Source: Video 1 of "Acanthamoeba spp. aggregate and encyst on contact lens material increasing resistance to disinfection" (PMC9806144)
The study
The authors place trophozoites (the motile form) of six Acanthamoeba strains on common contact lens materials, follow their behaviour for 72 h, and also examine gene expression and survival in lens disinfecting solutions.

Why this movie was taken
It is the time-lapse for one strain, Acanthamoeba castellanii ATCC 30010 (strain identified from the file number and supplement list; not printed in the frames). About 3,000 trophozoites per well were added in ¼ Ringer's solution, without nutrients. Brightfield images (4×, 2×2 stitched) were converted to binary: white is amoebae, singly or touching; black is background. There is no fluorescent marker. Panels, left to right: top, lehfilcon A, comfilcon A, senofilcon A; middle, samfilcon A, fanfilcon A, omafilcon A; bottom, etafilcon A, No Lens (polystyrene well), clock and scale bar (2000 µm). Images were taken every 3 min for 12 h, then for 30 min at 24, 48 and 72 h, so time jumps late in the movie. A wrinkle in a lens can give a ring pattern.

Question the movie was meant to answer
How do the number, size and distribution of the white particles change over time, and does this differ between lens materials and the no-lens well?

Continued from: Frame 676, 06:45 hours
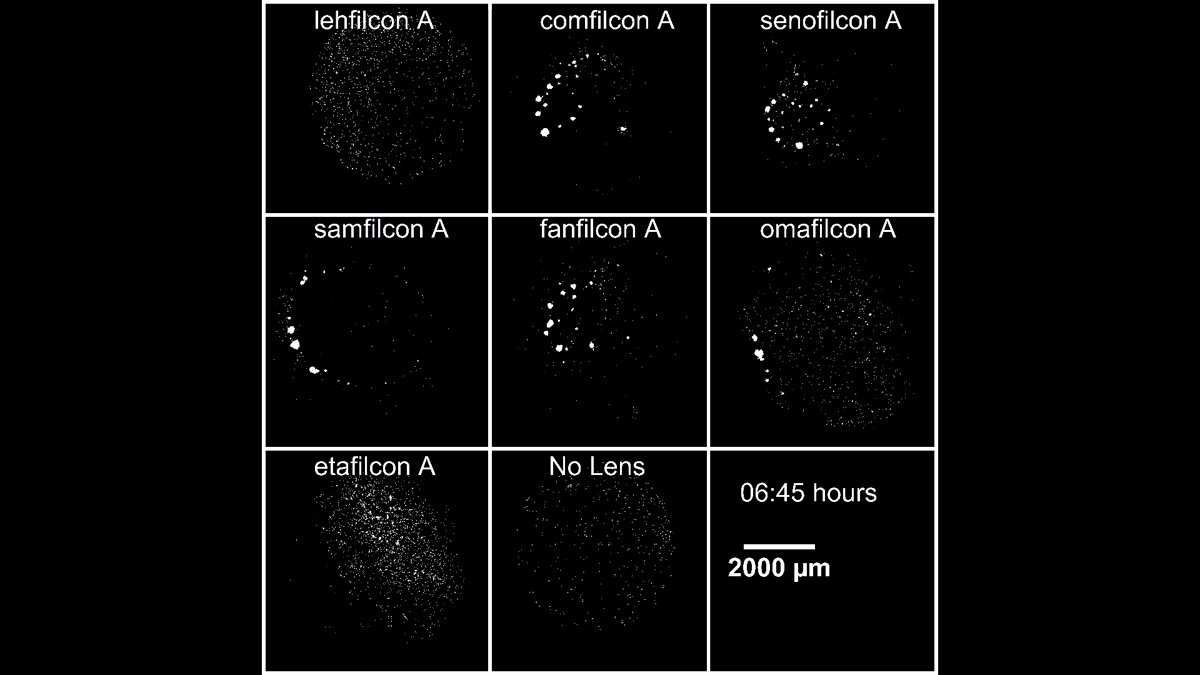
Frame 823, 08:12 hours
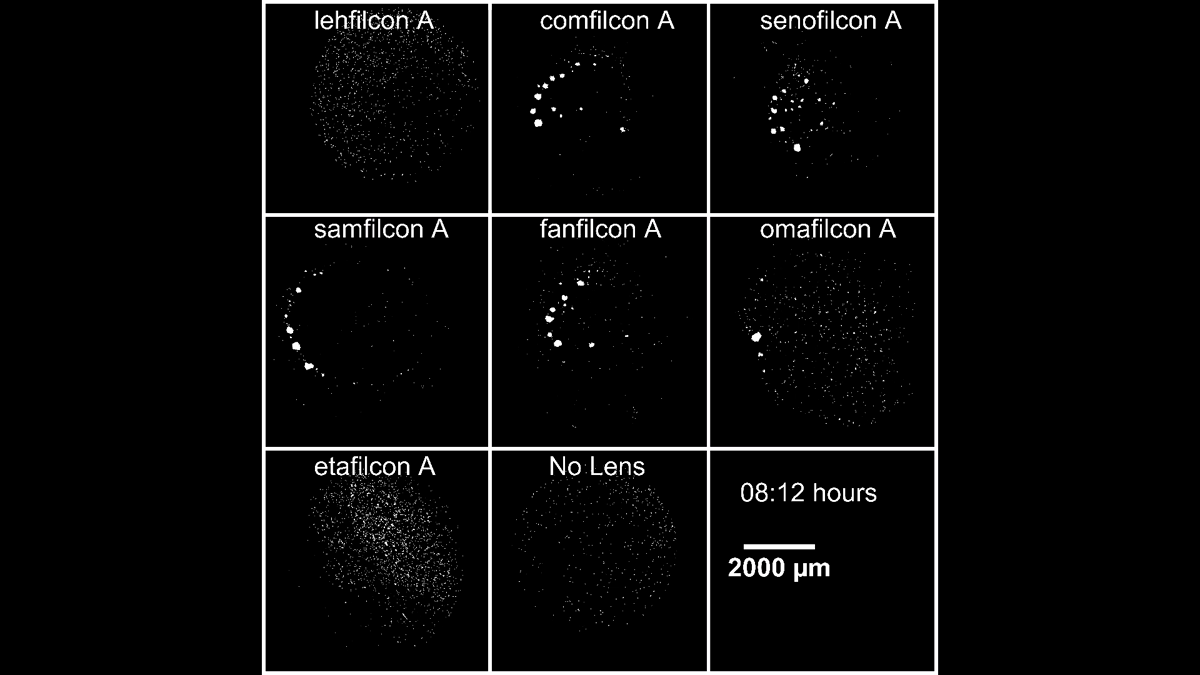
Aggregation now proceeds mainly by whole clumps creeping together along the rims. On omafilcon A, the larger rim mass travels roughly 400 µm toward its smaller neighbour, touches it by 07:42, and the joined mass is compact by 08:12. The small clumps behind follow the same way, so sliding along the rim remains plausible for the travel, while the rounding suggests adhesive cells tightening the mass, probably by actomyosin contraction.

On samfilcon A, the uppermost doublet fuses and moves down the ring while the lowest clump moves up. Comfilcon A's largest clump climbs its arc, and fanfilcon A's top pair joins as clumps below close up. This convergence fits either a shared low point or mutual crawling and pulling. Comfilcon A's opposite patch finally condenses into one small clump with few loose cells. Senofilcon A's main clumps mostly persist, yet loose cells collect just above its ring, roughly tripling there; they may have crawled in, been shed or come into focus, but they are not recruited.

Etafilcon A's larger particles disperse again, so they were transient contacts. Lehfilcon A and no-lens cells remain scattered.

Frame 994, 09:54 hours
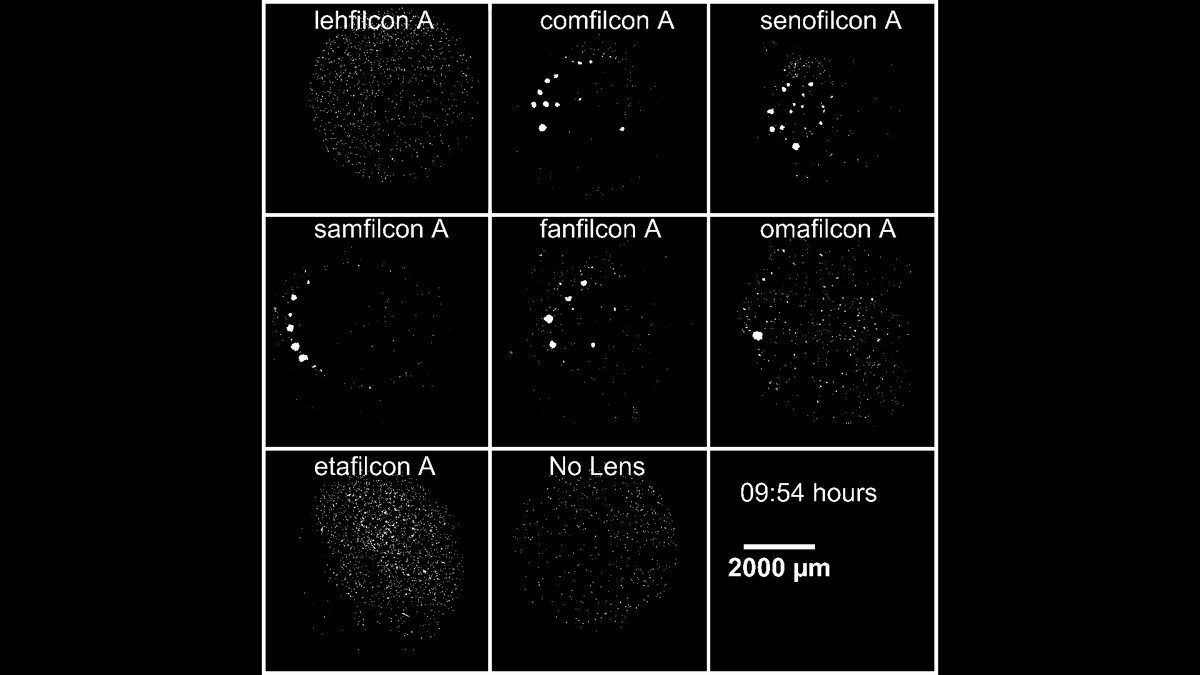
Whole clumps are still fusing, but they no longer all converge, so a shared low point is a weaker explanation for their travel. On comfilcon A, one arc clump moves roughly 300 µm inward, toward two interior clumps that fuse by about 09:36. Meanwhile the largest clump, which climbed before, reverses slightly, and the gap above it widens. Senofilcon A clumps also separate from one neighbour while approaching another. Such divergent paths suggest that adhesive cells crawl and pull locally, although uneven slopes or lens folds could also steer them.

Large clumps keep absorbing small ones. Fanfilcon A's adjacent pair fuses by 08:27, and the enlarged mass takes in the small clump below it by 09:36. Omafilcon A's rim mass gains its nearest lower neighbour by about 09:18 and the next by about 09:50. Samfilcon A's lowest clump nears the next, still without fusing. Recruitment is not universal, though: loose cells above senofilcon A's ring keep increasing without joining a clump.

Lehfilcon A, etafilcon A and no-lens cells remain essentially dispersed, so the surface difference persists.

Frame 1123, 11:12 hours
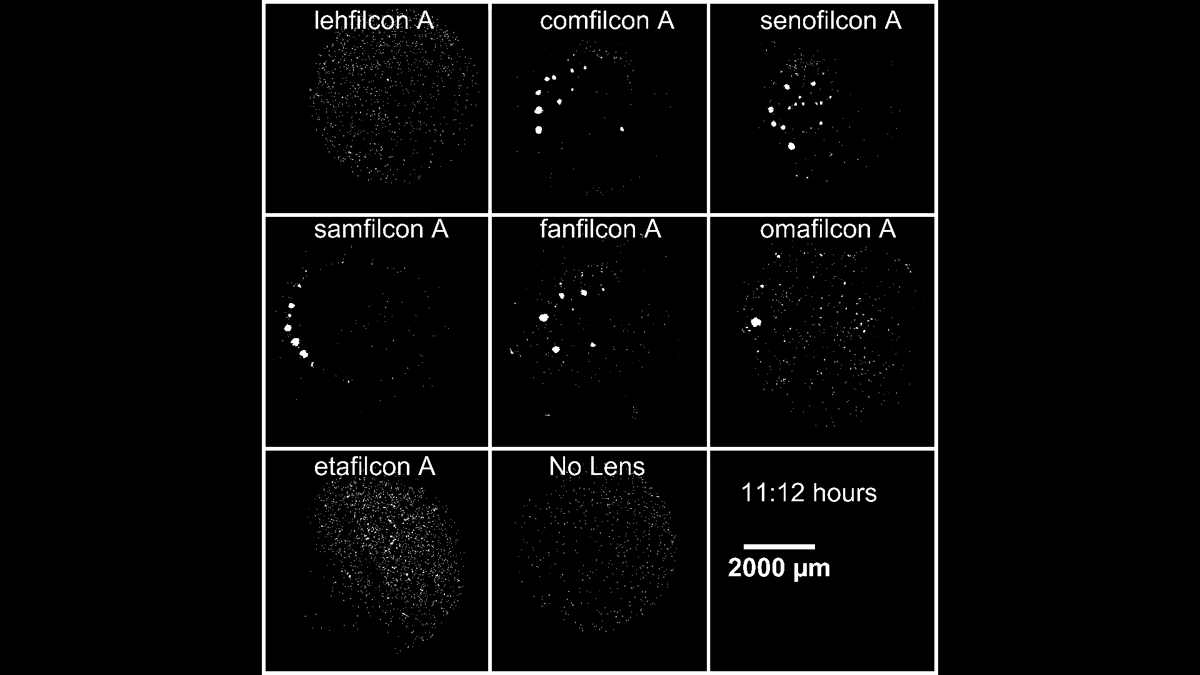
Fusion continues, but more slowly, and clump travel reverses often enough that approach does not guarantee joining. On comfilcon A, two neighbouring clumps beside the arc merge by 10:48, while the third, just inward, stays separate. A small close pair on senofilcon A also becomes one clump.

Elsewhere, clumps retreat or stall: samfilcon A's lowest pair remains unfused with a slightly wider gap, and the gap between fanfilcon A's two largest clumps grows by about 200 µm. On omafilcon A, the large rim mass first moves down, then reverses and climbs roughly 500 µm between 10:21 and 11:00, while a small clump above it shifts the opposite way. Neither a fixed low point nor one shared lens shift explains this easily; changing pulls among crawling, adhesive cells would, though local currents or slight lens movement remain possible.

Etafilcon A cells thin along one lower margin without lasting clumps, and lehfilcon A cells stay dispersed. No-lens cells now number about 410, more than twice their starting count, at much the same particle size and without clumping. Arrival from outside the imaged disc or some division despite starvation could explain the rise; these outlines cannot say which.

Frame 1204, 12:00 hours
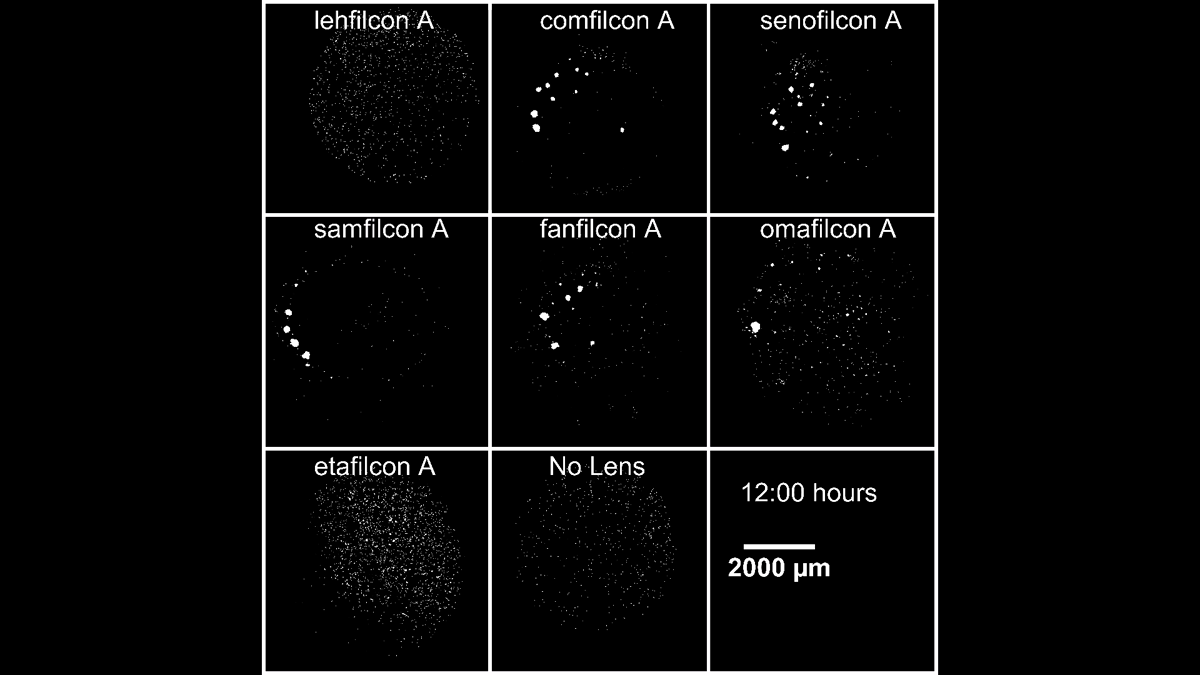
Aggregation is slowing into a state where large clumps meet or nearly meet without joining. On fanfilcon A, two upper clumps close from roughly 600 to 300 µm by 11:45, then stall and part slightly. Comfilcon A's two largest clumps narrow their gap to about 400 µm, while a close pair higher on the arc separates. Clumps that part so readily are probably pulled by their own crawling cells, with little sign of steady long-range attraction, though lens movement could contribute.

Fusion now mainly takes in small clumps. Samfilcon A's uppermost large clump absorbs its small neighbour and then looks compact, while the lowest large pair stays apart. Senofilcon A's row of small particles gathers into fewer, larger ones by about 11:54, suggesting that close neighbours still adhere and contract together.

Omafilcon A's rim mass persists, while its interior particles become fewer; loose specks nearby favour partial dispersal, but focus may contribute. Lehfilcon A, etafilcon A and no-lens cells remain unclumped after 12 hours, so time alone does not produce aggregation.

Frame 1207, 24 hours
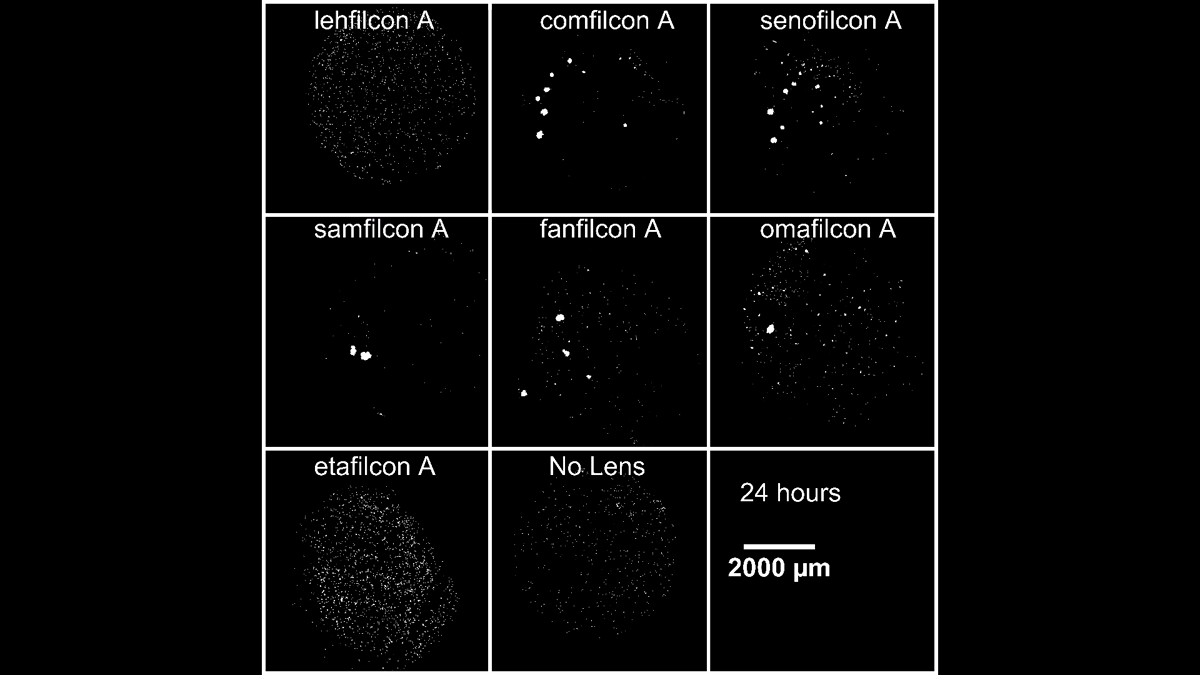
The clumps largely hold together after 24 hours, so aggregation is durable, although the unrecorded 12-hour gap hides how they joined. On samfilcon A, the chain of four large clumps gives way to two lobed masses lying close together. Fusion is likely, and the lobes suggest cells that have joined but not yet rounded up. These masses lie over 1 mm inward, and the faint ring of loose cells is displaced the same way, so lens movement probably explains much of the travel.

Comfilcon A's two largest clumps remain separate, with a wider gap, supporting little long-range attraction. Fanfilcon A has fewer clumps, one now isolated far from the rest. Omafilcon A's main mass looks smaller while loose cells increase nearby, consistent with compaction, partial shedding or both.

Etafilcon A cells shift as a population yet stay unclumped, as do lehfilcon A and no-lens cells. Lehfilcon A and etafilcon A show about as many particles as at 12 hours, and the no-lens count falls by about 15%, so its earlier rise has stopped, as starvation would favour. Encystment cannot be judged here.

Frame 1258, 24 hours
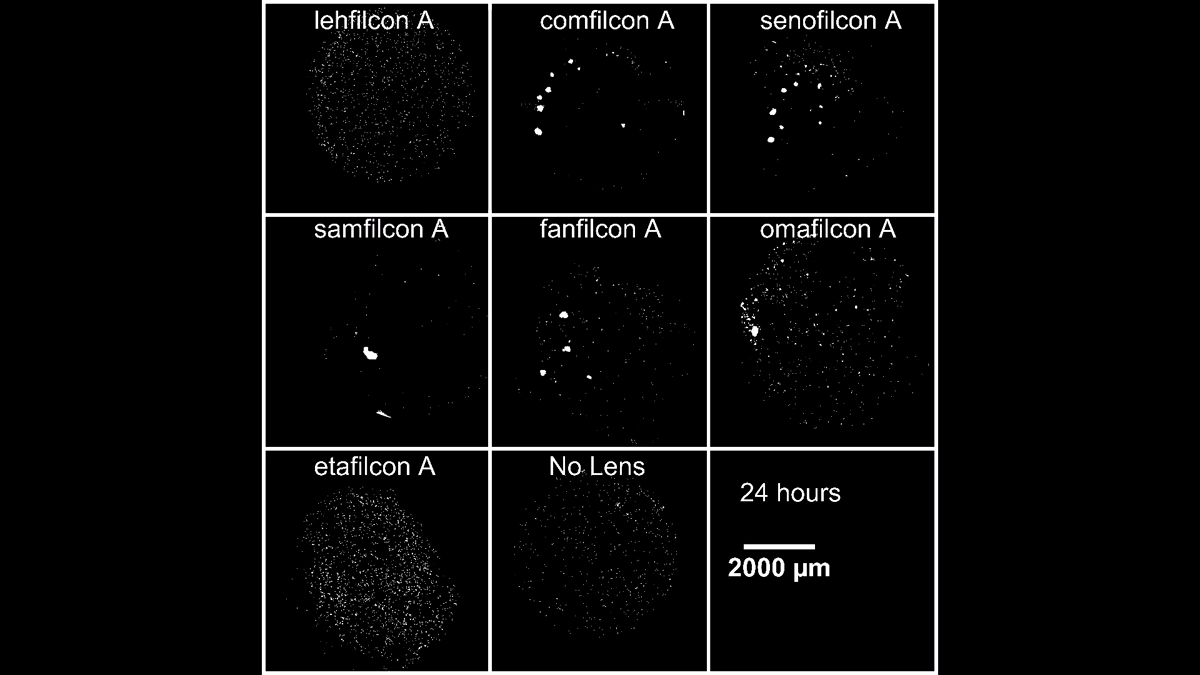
Clumps are still moving and fusing during the 24-hour session, so the aggregates remain dynamic. On samfilcon A, the two lobed masses, about 350 µm apart centre to centre, draw together, touch about midway and form one notched, elongated mass. This supports the fusion I inferred across the unrecorded gap; the cells have probably adhered but not yet contracted into a rounded clump. The abrupt wedge below is more likely a lens edge or wrinkle.

On fanfilcon A, the clump I called isolated travels roughly 750 µm back toward the others, which barely shift. Whole-lens movement therefore does not explain it, but this is fast for collective crawling, so sliding or local flow may help. Two comfilcon A neighbours close up without clearly fusing. Omafilcon A's main mass moves outward, then stalls as small particles gather along the adjacent rim, fitting crowding against a slope or fold more than simple shedding.

Lehfilcon A, etafilcon A and no-lens cells remain dispersed.

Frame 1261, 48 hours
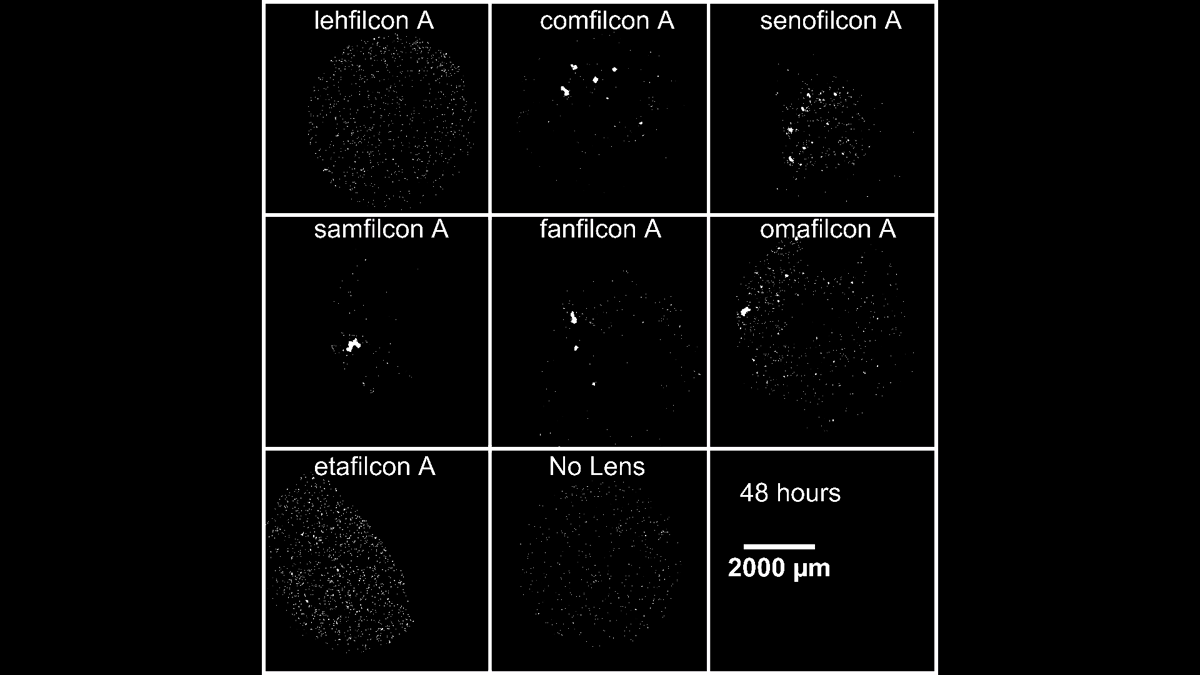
The aggregates survive to 48 hours but are being remodelled, with likely fusion on some lenses and apparent shedding on others. The 24-hour gap hides the steps. Comfilcon A's arc gives way to four main clumps, some irregular and lying further inward. They are fewer but hardly larger, so fusion probably combined with packing or loss of cells, and lens movement may explain the displacement. Omafilcon A's rim mass is no larger, although most small particles beside it are gone; they may have been absorbed or have moved off.

Samfilcon A's joined mass stays lobed, so compaction is not inevitable as I implied; starved cells may contract less, or new clumps may have joined. Its wedge has gone, supporting a wrinkle. Senofilcon A's largest clumps shrink by nearly half in area as loose cells multiply among them, consistent with cells leaving, though refocusing could reveal hidden ones. Adhesion is therefore probably reversible.

Etafilcon A cells shift together behind a sharp boundary, probably lens movement or folding, yet remain unclumped, as do lehfilcon A and no-lens cells. All three show roughly 15–20% fewer particles than a day earlier, which detachment, death, shrinkage on encysting or, on etafilcon A, the displaced lens could cause.

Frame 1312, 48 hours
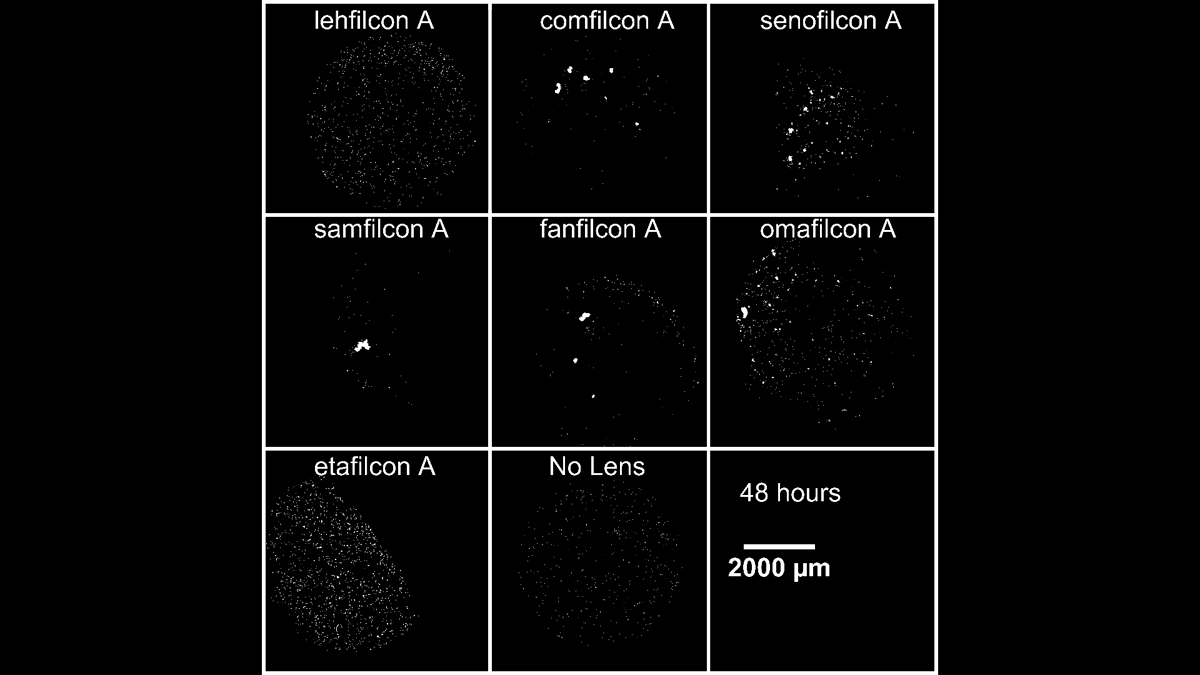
The clumps now mostly move and turn as intact bodies, with no clear new fusion among the largest. Fanfilcon A's elongated mass swings from upright through horizontal to the opposite tilt, then partly back, without breaking; comfilcon A's largest clump, samfilcon A's lobed mass and omafilcon A's rim mass also reorient. Cells therefore probably grip one another better than the lens. Uneven pulling by cells at a clump's edge could turn it, but flow or sliding is also possible.

Travel looks more passive: fanfilcon A's two smaller clumps shift about 350 µm in nearly the same direction, and comfilcon A's clumps all drift toward one side by differing amounts. Fanfilcon A's loose cells collect into an arc along one margin instead of joining its clumps, so loose cells are not all drawn in.

Senofilcon A's clumps barely shrink further, so any shedding is slow. Lehfilcon A, etafilcon A and no-lens cells remain dispersed.

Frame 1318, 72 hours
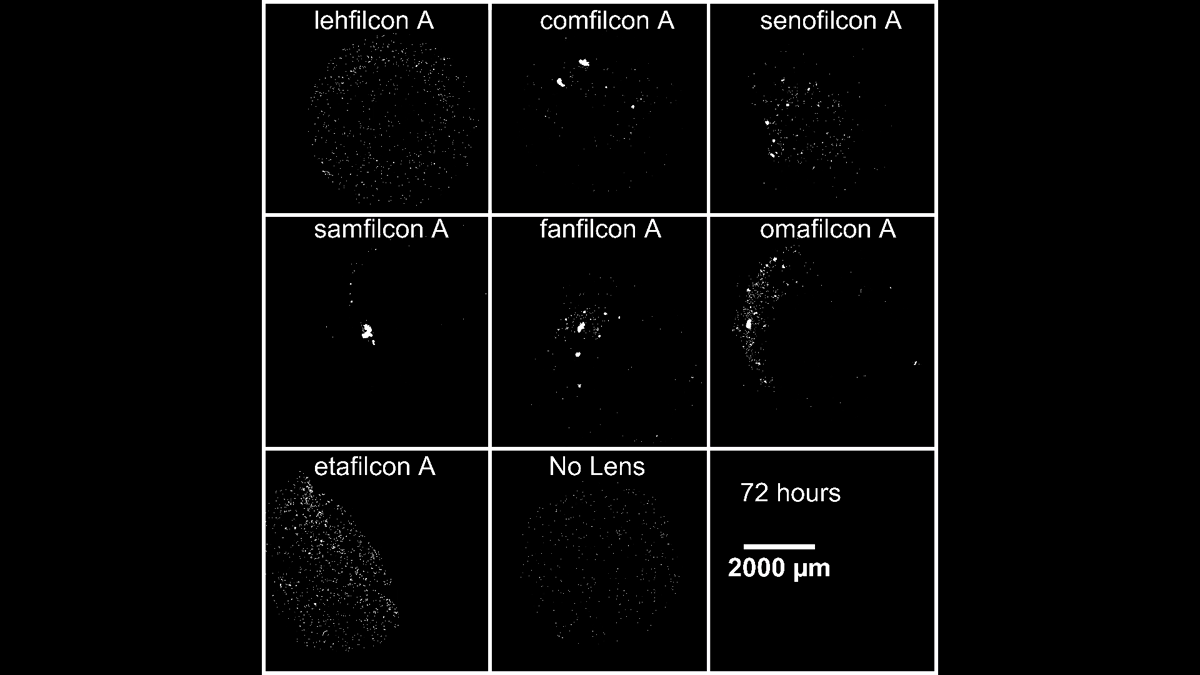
The clumps outlast three days without food, and the aggregating lenses still differ from the dispersed ones, though the unrecorded 24 hours hides each step. Comfilcon A's four main clumps give way to two large ones, most simply by fusion. Samfilcon A's lobed mass is more compact, with a small satellite and few loose cells left nearby, so slow contraction and recruitment probably continued, although loose cells could have detached or left focus.

Fanfilcon A's marginal arc of cells has largely gone, and a halo of loose cells and small clumps now surrounds its main mass; the arc was therefore temporary, and the halo could be arriving or shed cells. Senofilcon A's clumps are smaller among persistent single cells, again suggesting reversible adhesion.

Omafilcon A's interior empties while single cells crowd a rim crescent, more likely from sliding or lens movement than attraction. Etafilcon A cells crowd near a reshaped edge, probably a fold, yet stay mostly unclumped. Lehfilcon A and no-lens cells remain dispersed, and both have lost about a third of their particles since 24 hours. Detachment, death or shrinkage below detection could do this. In other work, 20–50% of this genotype encysts over 24–72 hours in the same solution (PMC12626805), but these outlines cannot show cysts.

